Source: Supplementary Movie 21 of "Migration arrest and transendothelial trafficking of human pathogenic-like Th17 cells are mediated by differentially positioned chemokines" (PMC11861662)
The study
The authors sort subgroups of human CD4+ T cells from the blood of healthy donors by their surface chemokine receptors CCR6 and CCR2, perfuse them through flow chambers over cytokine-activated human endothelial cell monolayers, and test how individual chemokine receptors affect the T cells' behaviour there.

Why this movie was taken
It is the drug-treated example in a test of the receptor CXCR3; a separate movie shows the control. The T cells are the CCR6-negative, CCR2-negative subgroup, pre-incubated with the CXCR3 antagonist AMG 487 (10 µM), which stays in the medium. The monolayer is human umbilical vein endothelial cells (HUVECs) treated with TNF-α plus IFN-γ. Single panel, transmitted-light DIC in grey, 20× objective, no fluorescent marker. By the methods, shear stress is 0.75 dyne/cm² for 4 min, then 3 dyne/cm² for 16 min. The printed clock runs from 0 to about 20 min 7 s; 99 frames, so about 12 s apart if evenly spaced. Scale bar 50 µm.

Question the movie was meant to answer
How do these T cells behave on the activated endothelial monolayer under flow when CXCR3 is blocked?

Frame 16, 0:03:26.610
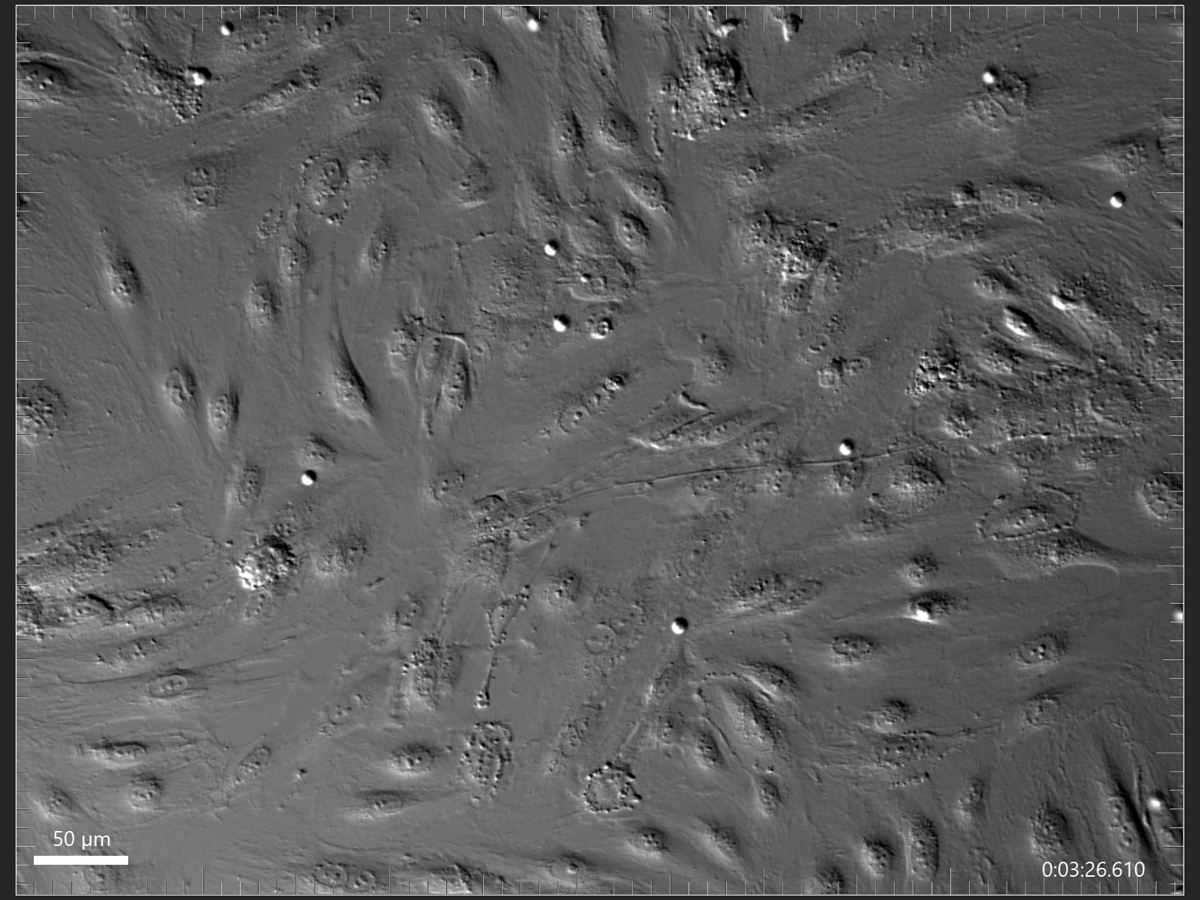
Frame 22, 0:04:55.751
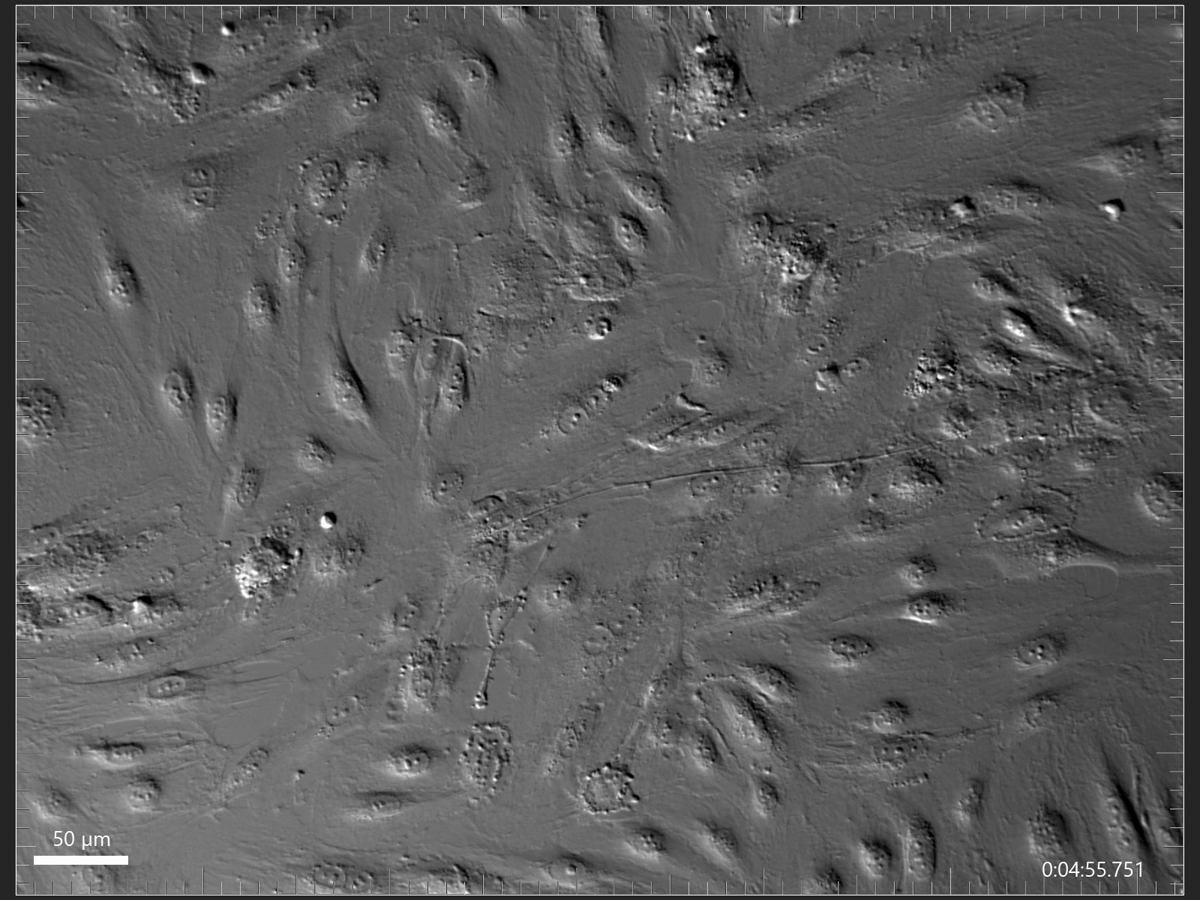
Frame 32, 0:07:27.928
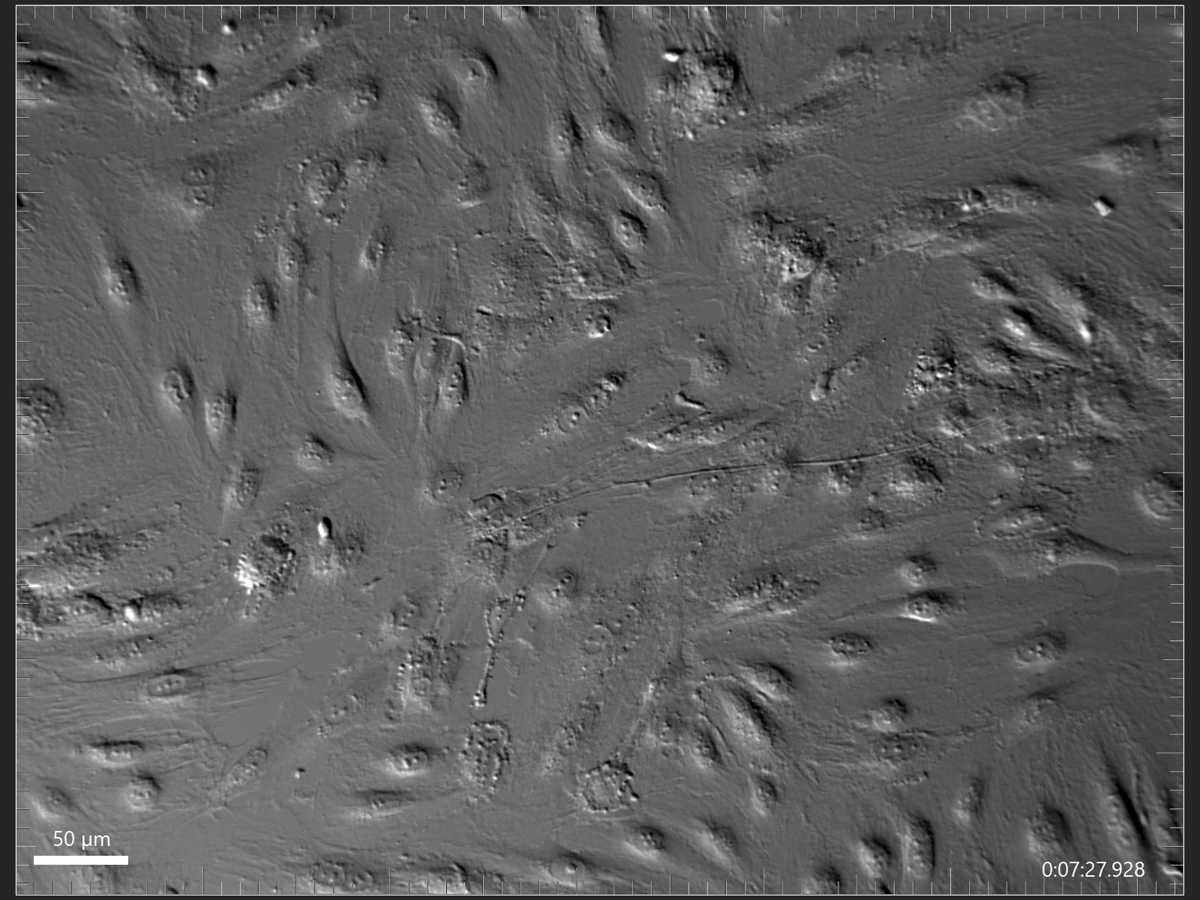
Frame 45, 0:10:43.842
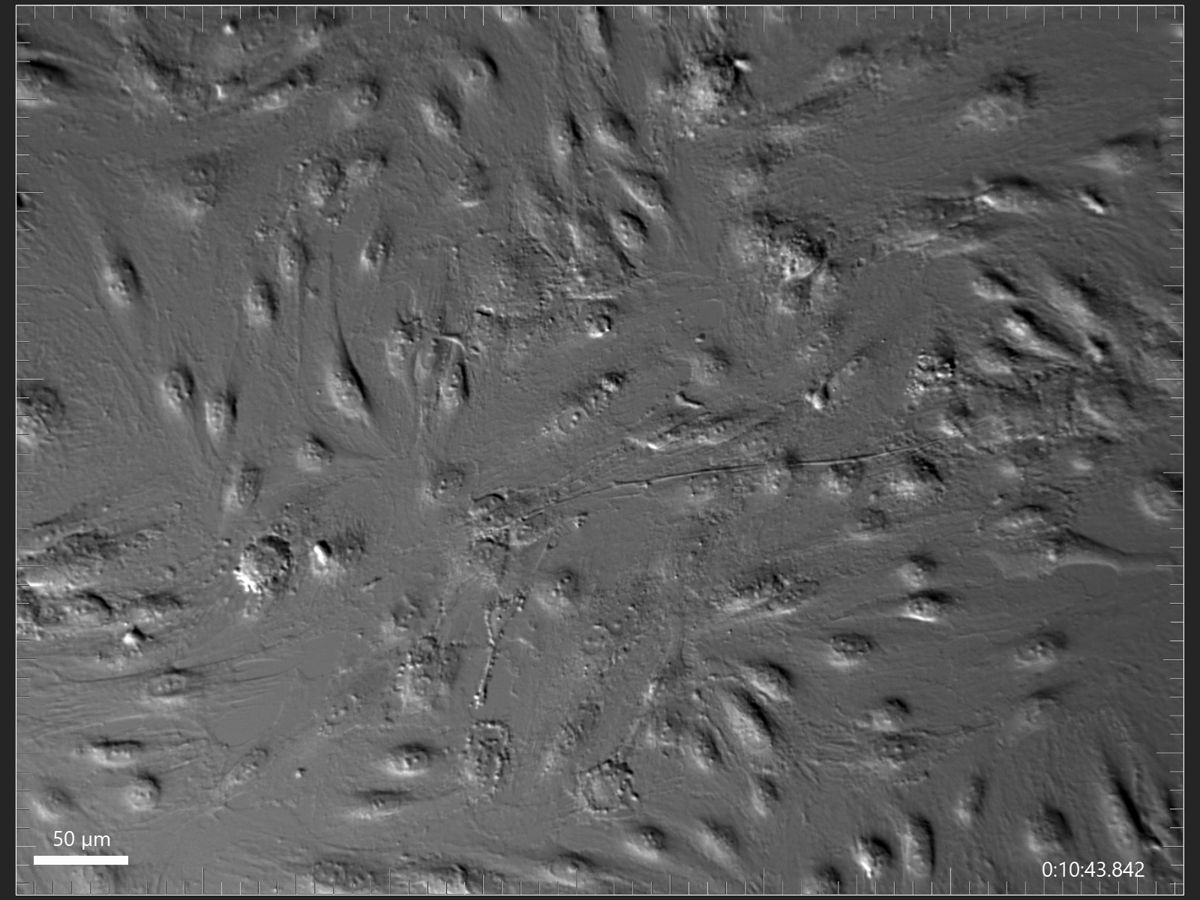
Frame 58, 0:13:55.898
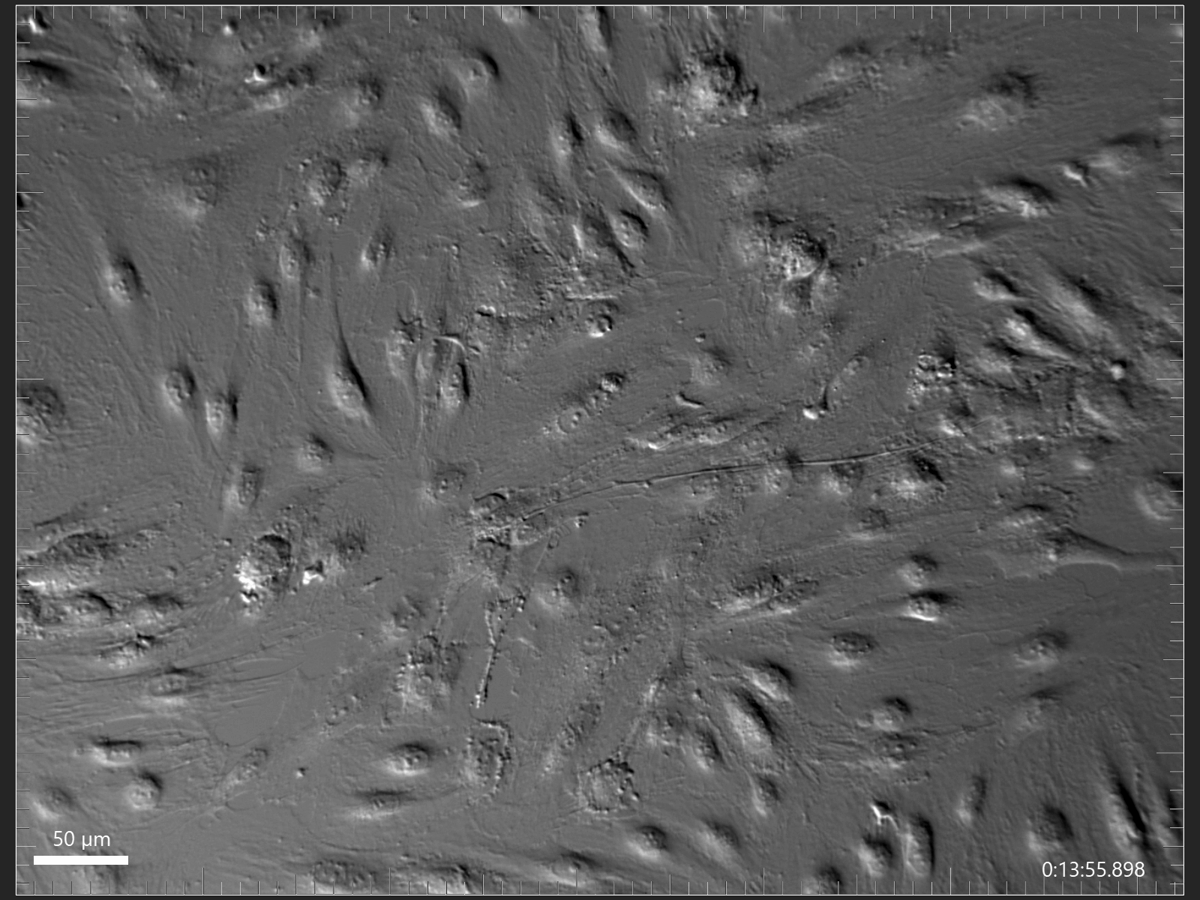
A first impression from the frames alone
A T cell creeps at about 2 µm/min while a strand behind it lengthens to tens of µm and becomes beaded. The T cell arrests and flattens beside an oval endothelial nucleus (frames 12-15). It then moves steadily away and stays joined to the nuclear region by a thin ridge, which is clear by frame 48. By about frames 79-99 the ridge is narrow, broken into dots, and roughly 50 µm long by eye. That is several T-cell diameters, long for an ordinary uropod, while the body stays small and bright. Inference: the rear fails to release, because of poor integrin or tether turnover, and is drawn into a long membrane tail or retraction fibre whose beads could be shed. Alternatively the T cell drags or follows an endothelial fold or process. Known from other work: leukocytes with impaired rear release can grow very long tails, and migrating leukocytes can leave membrane trails. Whether CXCR3 blockade contributes is unknown.

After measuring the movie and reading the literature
Slow T cell's tail is shorter than claimed
A slowly crawling T cell seems to pull out a 50-micrometre beaded strand, but the upper part of that strand lies on an endothelial nucleus and granules that were there before the T cell arrived, and the T cell with its own short tail measures only about 15 to 27 micrometres.

Tests that could not be done come first. Nothing is labelled, so whether the dotted line is T-cell membrane is untested. A drug effect is untested: this is one treated cell. Automatic comparison with 14 other cells failed, because many outlines fell on endothelium, and those numbers are withdrawn.

The reader saw a T cell creep from an endothelial nucleus while a strand behind it grew to about 50 µm and became beaded, and suggested that its rear failed to let go.

The cell and pace are real. It lands at about 2 min, flattens beside an oval nucleus and creeps down-left, its front moving at 2.0-2.1 µm/min.

The long strand is not one growing tail. In a kymograph along the path the rear moves with the front, and body plus tail has a median length of 15-18 µm. The upper part overlies a nucleus and granules present before the T cell came. They stay in place, and a map of change lights up only the T-cell track. So the reader's own refutation test is met for the upper part, not for the short tail.

Why the ridge stands out later is only partly explained. Relief rises in 124 of 140 blocks (median 1.34), but the upper-strand block gains 1.66, more than most, and its far end correlates only 0.45 with the early frames. Some local endothelial change is possible.

A small event remains. Late in the movie a thin dotted line trails the body, its tip near one spot for about 1.2-1.7 min while the front advances. One measure gives 23.2 to 27.4 µm over frames 79-99, a stricter one 17.7 µm at the end. No bead detaches, and the last 16 frames span 12 s.

Without the drug, 2 of 2 cells viewed closely in Supplementary Movie 17 stretch to about 24-25 µm. The one viewed in Movie 20, the matched control, had no tail. None of the three showed a dotted tail. So the length is ordinary in this assay, while the dotted form is unmatched in this small sample.

Best reading: a slow crawler with a short uropod that moves in steps, lined up with an endothelial ridge (85%). The paper counts rolling, arrest and transmigration; Figs 4, 5 and 8 and the supplements available do not show tails. Attached tails that later retract are known in ROCK-inhibited T cells (PMC2808253). Membrane labels and a longer recording would settle the rest.

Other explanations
1. Failed rear release drawing a 50 µm membrane tail: about 2%. Against: the rear advances, and no moving signal reaches the upper strand.
2. A short late pinning, ending in a longer tail or left-behind beads: about 9%. For: tip near one spot in frames 77-99 while the front advances, dotted line, not matched in the 3 comparison cells. Against: threshold-dependent length; the movie ends.
3. T cell dragging or lifting an endothelial process: about 4%. For: extra local relief (1.66). Against: granules along the ridge do not move with it.
4. Tail caught while the body is partly under the monolayer: cannot be told without z-information. Against: body stays bright, the paper scores transmigration by stepwise darkening and plots none for this subgroup in Fig. 5b.
5. Effect of AMG 487: untested; one treated cell and one matched-control cell cannot show it.

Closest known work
Nearest opened: PMC2808253 (passages). T cells given the ROCK inhibitor Y-27632 grow a long tail that stays attached while the body moves on and in most cases retracts; it cites the same in blood lymphocytes, eosinophils and monocytes. Same: fixed rear with advancing front. Differs: ROCK inhibitor, ICAM-1 coating. Left as new: nothing established, only one brief unlabelled stretch.
PMC5810271 (passages opened): T cells crawling above and below endothelial monolayers, DIC and interference reflection; no tail finding in the passages read.
Not opened, abstract openings only: PMC3808352, PMC9630475, PMC10431918, PMC13694715 (uropod retraction or detachment); PMC8230032 (neutrophil tethers about 20 µm).

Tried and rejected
Withdrawn: the length ranges and speeds of 14 comparison cells and the pinned-end counts. The overlay in a check shows many end points on endothelium, a neighbour or a ghost of the median image. The repeat in a check failed for the same reason in most panels; only outlines that sit on the cell are kept (Movie 17 cell, 22.3 µm at frame 46 and 25.0 µm at frame 49). The all-object survey was rejected because its longest objects include endothelial cells. Stage drift or focus as source of the strand was rejected. Threshold errors: rear merged with the nucleus at frame 31 (27.8 µm); tail lost at frame 68 (9.9 µm).

